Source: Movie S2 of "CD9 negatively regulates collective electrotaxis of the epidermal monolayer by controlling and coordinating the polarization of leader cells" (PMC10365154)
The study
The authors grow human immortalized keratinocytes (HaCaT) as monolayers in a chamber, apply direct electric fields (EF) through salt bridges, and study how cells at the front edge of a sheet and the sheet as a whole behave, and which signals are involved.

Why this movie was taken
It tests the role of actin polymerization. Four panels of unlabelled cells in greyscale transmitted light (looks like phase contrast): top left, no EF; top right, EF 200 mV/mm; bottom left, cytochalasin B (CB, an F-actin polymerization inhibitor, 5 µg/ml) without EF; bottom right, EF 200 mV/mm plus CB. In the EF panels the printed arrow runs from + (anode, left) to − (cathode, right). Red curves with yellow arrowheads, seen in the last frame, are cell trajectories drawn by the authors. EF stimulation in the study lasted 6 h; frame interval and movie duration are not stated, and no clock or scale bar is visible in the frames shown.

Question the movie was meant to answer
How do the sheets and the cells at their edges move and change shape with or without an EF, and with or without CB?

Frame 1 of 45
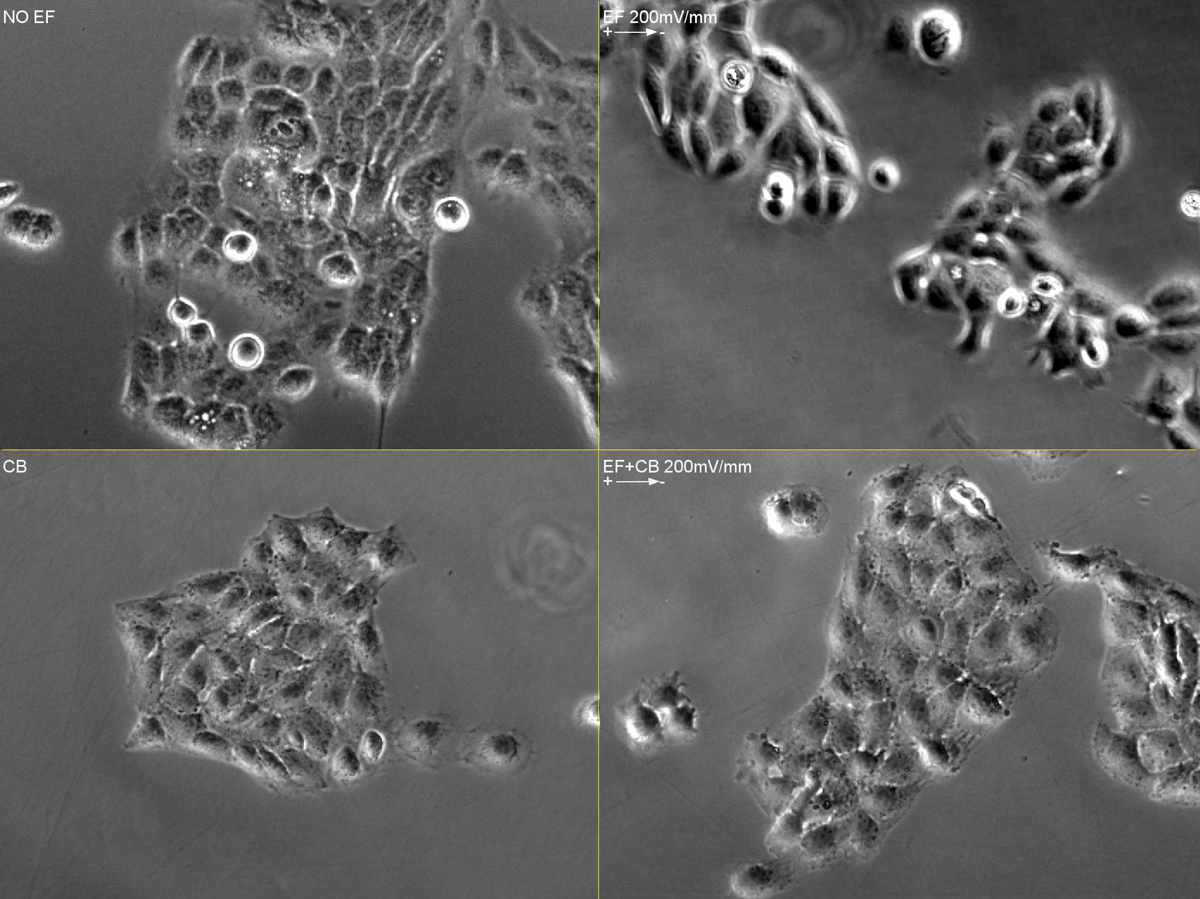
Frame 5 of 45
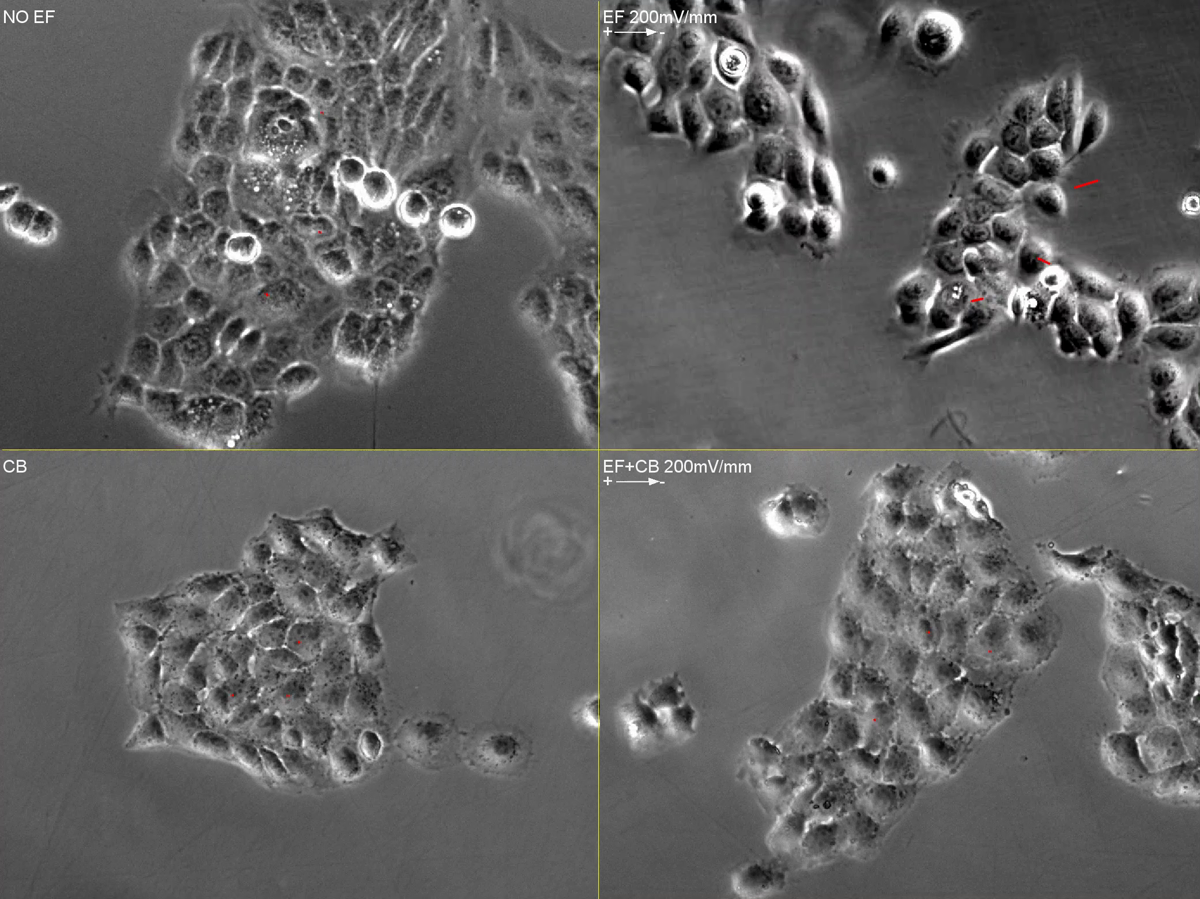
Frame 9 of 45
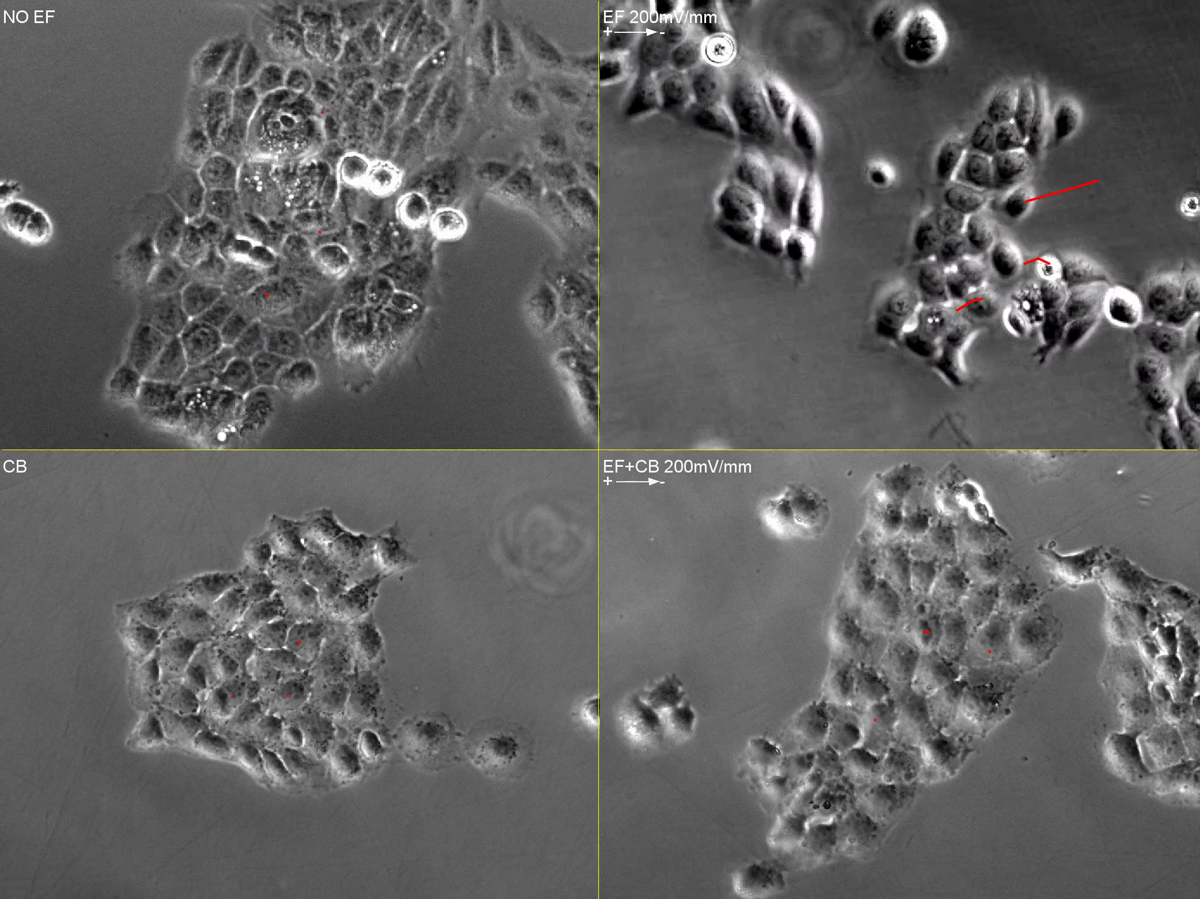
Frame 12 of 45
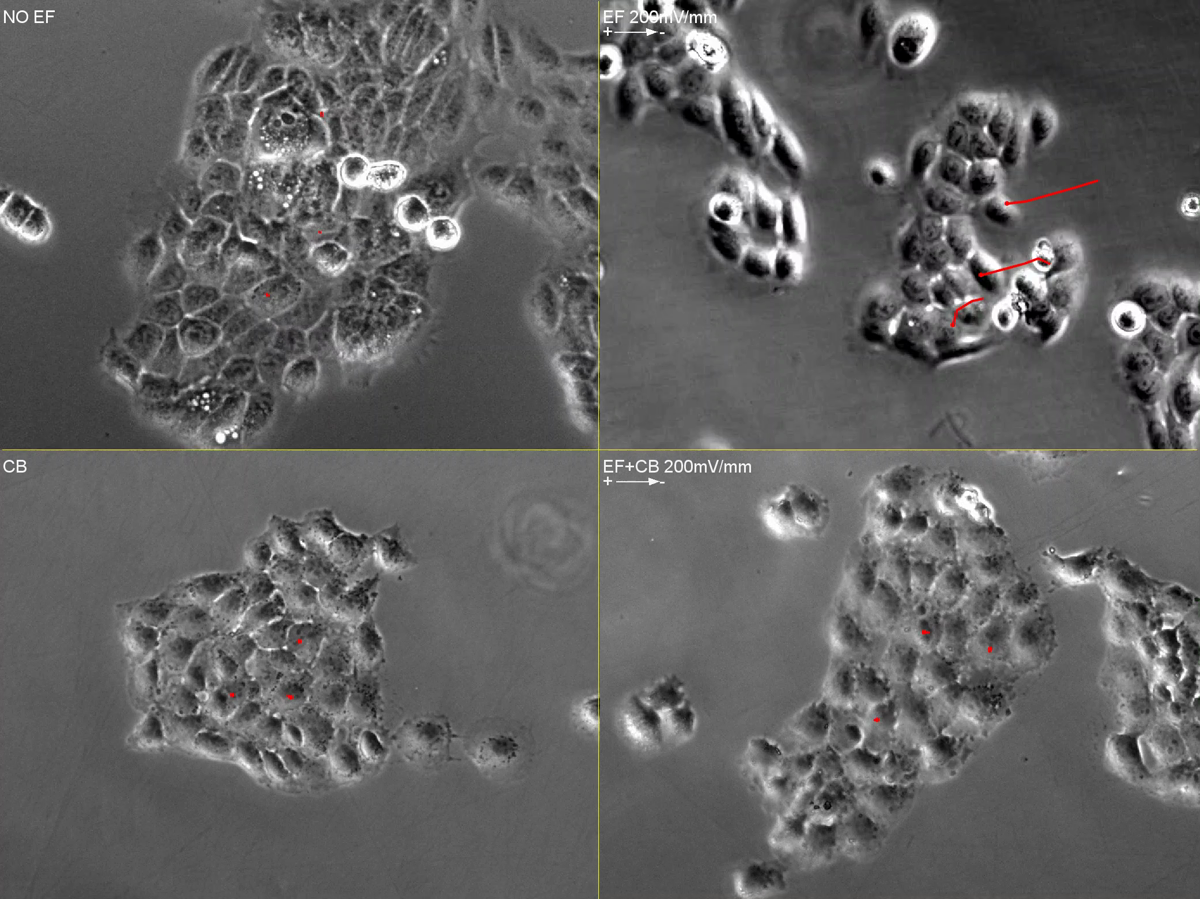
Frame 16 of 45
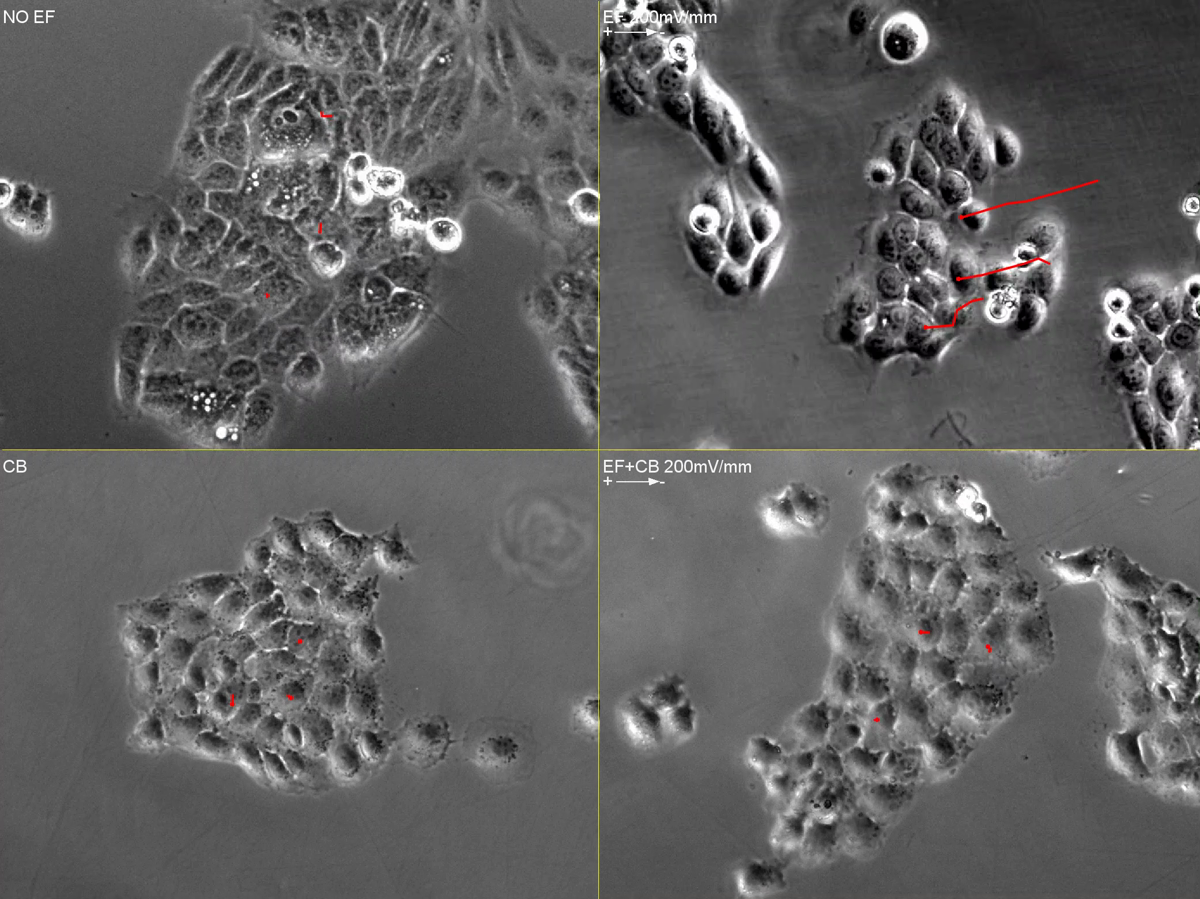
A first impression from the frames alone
A bridging cell rounds up just as the sheet splits into separately moving groups. Frames: in frames 1-7 a strip of cells joins the central and lagging cells to the cathodal colony. In frames 8-9 the cell in this strip becomes bright and round. By frame 11 a clear gap separates it from the lagging group, and it remains beside the colony. A pair occupies its place by frame 16, so the rounding was probably mitotic. Established: mitotic cells lose much of their substrate adhesion and change junctional tension. Inference: mitosis at a narrow, stretched bridge may trigger fission of a galvanotaxing sheet, so group size would depend partly on where cells divide. The order could also be reversed, with rupture causing rounding.

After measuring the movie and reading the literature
A dividing cell precedes a brief sheet split
In one skin-cell sheet moving in an electric field, the single cell bridging two groups rounded up to divide, its link to one group then parted, and the groups touched again later; whether division caused the split is untested.

What cannot be tested here comes first. Nothing in these movies blocks mitosis, labels junctions or DNA, or measures tension, so cause is open. The event itself, in one bridge, is real.

In the field-only panel a single keratinocyte fills the strip between the lagging cells and the cathodal colony. Through frame 7 it is broad, with a long bright junction on its left but only a corner touching the colony. At frame 8 it rounds; at frame 9 it is bright and still touched by a tapered cell on its left; at frame 10 that contact is gone. It is two-lobed at frame 15, so the rounding was almost certainly mitosis. Its bright ring closes at frame 8, while a separate mask stays one mass through frame 9 and splits at frame 10. The reader's refutation, a junction visibly broken before rounding, is not met, although partial earlier loss would be invisible at this interval and the cell was partly rounded in frames 1-3.

The reader missed the sequel. The gap reaches about 30 pixels at frame 18, narrows, and the masks touch again from frame 29. If the movie spans six hours, the split lasts about two and a half hours. A lasting effect on group size is therefore not supported here.

The full sequence repeats in none of three other movies. Two show part of it: in S3 a cell beside a small trailing group rounds and loses colony contact, order unresolved; in S4 one edge cell rounds and loses its tether, without any group splitting.

The comparison counts weaken the causal reading. Links with a rounding cell lost a contact in 3 of 3 noticed cases, but links without one broke in 3 of 4 (the fourth held as a thread). The cases were hand-picked and too few to differ. Mitosis is thus not necessary, and whether it raises the chance of breaking is unknown. Dividing cells within broad sheets did not split them, but those are not matched bridges.

I still slightly favour rounding as a permissive trigger at an already weak bridge, at about 50%, with coincidence close behind at 38%. The paper text and the figures opened, including Fig. 2 for this movie, do not report the split. The nearest opened paper shows small barrier leaks around dividing MDCK cells. What is new is one filmed, reversible split, a modest case of a known kind.

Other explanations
1. Coincidence: the bridge would have parted anyway as groups moved differently. For: 3 of 4 noticed non-mitotic links also broke. Against: close timing in the main case. About 38%.
2. Rupture first, rounding a consequence. Against: at frames 8-9 the rounded cell is still joined on the left, and it divides at 15. For: 8-min sampling cannot exclude partial junction loss before frame 8. About 8%.
3. Death or extrusion. Against: clean ring then two lobes, unlike nearby blebbing debris. About 2%.
4. Drift or mask artefact. Against: static mark, raw frames and mask agree. About 1%.

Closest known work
Nearest opened: PMC11744050 (passages): dividing MDCK cells show barrier leaks, particularly in telophase, limited by alpha-catenin phosphorylation. Same: division weakens the interface with neighbours. Differs: confluent, small leaks, no group separation, no field; here contact is lost near rounding.
PMC7132200 (opened, passages): E-cadherin falls during rounding in fly wing epithelium and re-forms after; some cultured mammalian cells retain junctions, which speaks against a general rule. No tissue split.
PMC11525174 (opened, passages): suspended monolayers rupture under stretch with few divisions, so division is not required.
PMC4696517 and PMC6131553: abstracts only. Searches in checks showed no report of mitosis splitting a migrating group. Left as new: one filmed, reversible split of an electrotaxing HaCaT group at a dividing bridge cell.

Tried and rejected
Upper-left group tested as a second mitotic split: its neck thins in frames 7-14 with no round cell at the neck; links on its left side open, a thread on the right holds to at least frame 24, and contact is unclear by frame 32. No-EF round cells lie in a broad sheet or at its edge with no split; not a matched control. S1 no-EF round cells at the lower edge cause no clear group separation. S3 vector: a cell rounding at a concave colony edge in frames 10-18 causes no split. S4: a dividing pair inside the sheet stays in it. CB panels move too little to test. The earlier wording that the non-mitotic neck supports a trigger is withdrawn: most non-mitotic links seen did break. No breakage rate per bridge was computed.

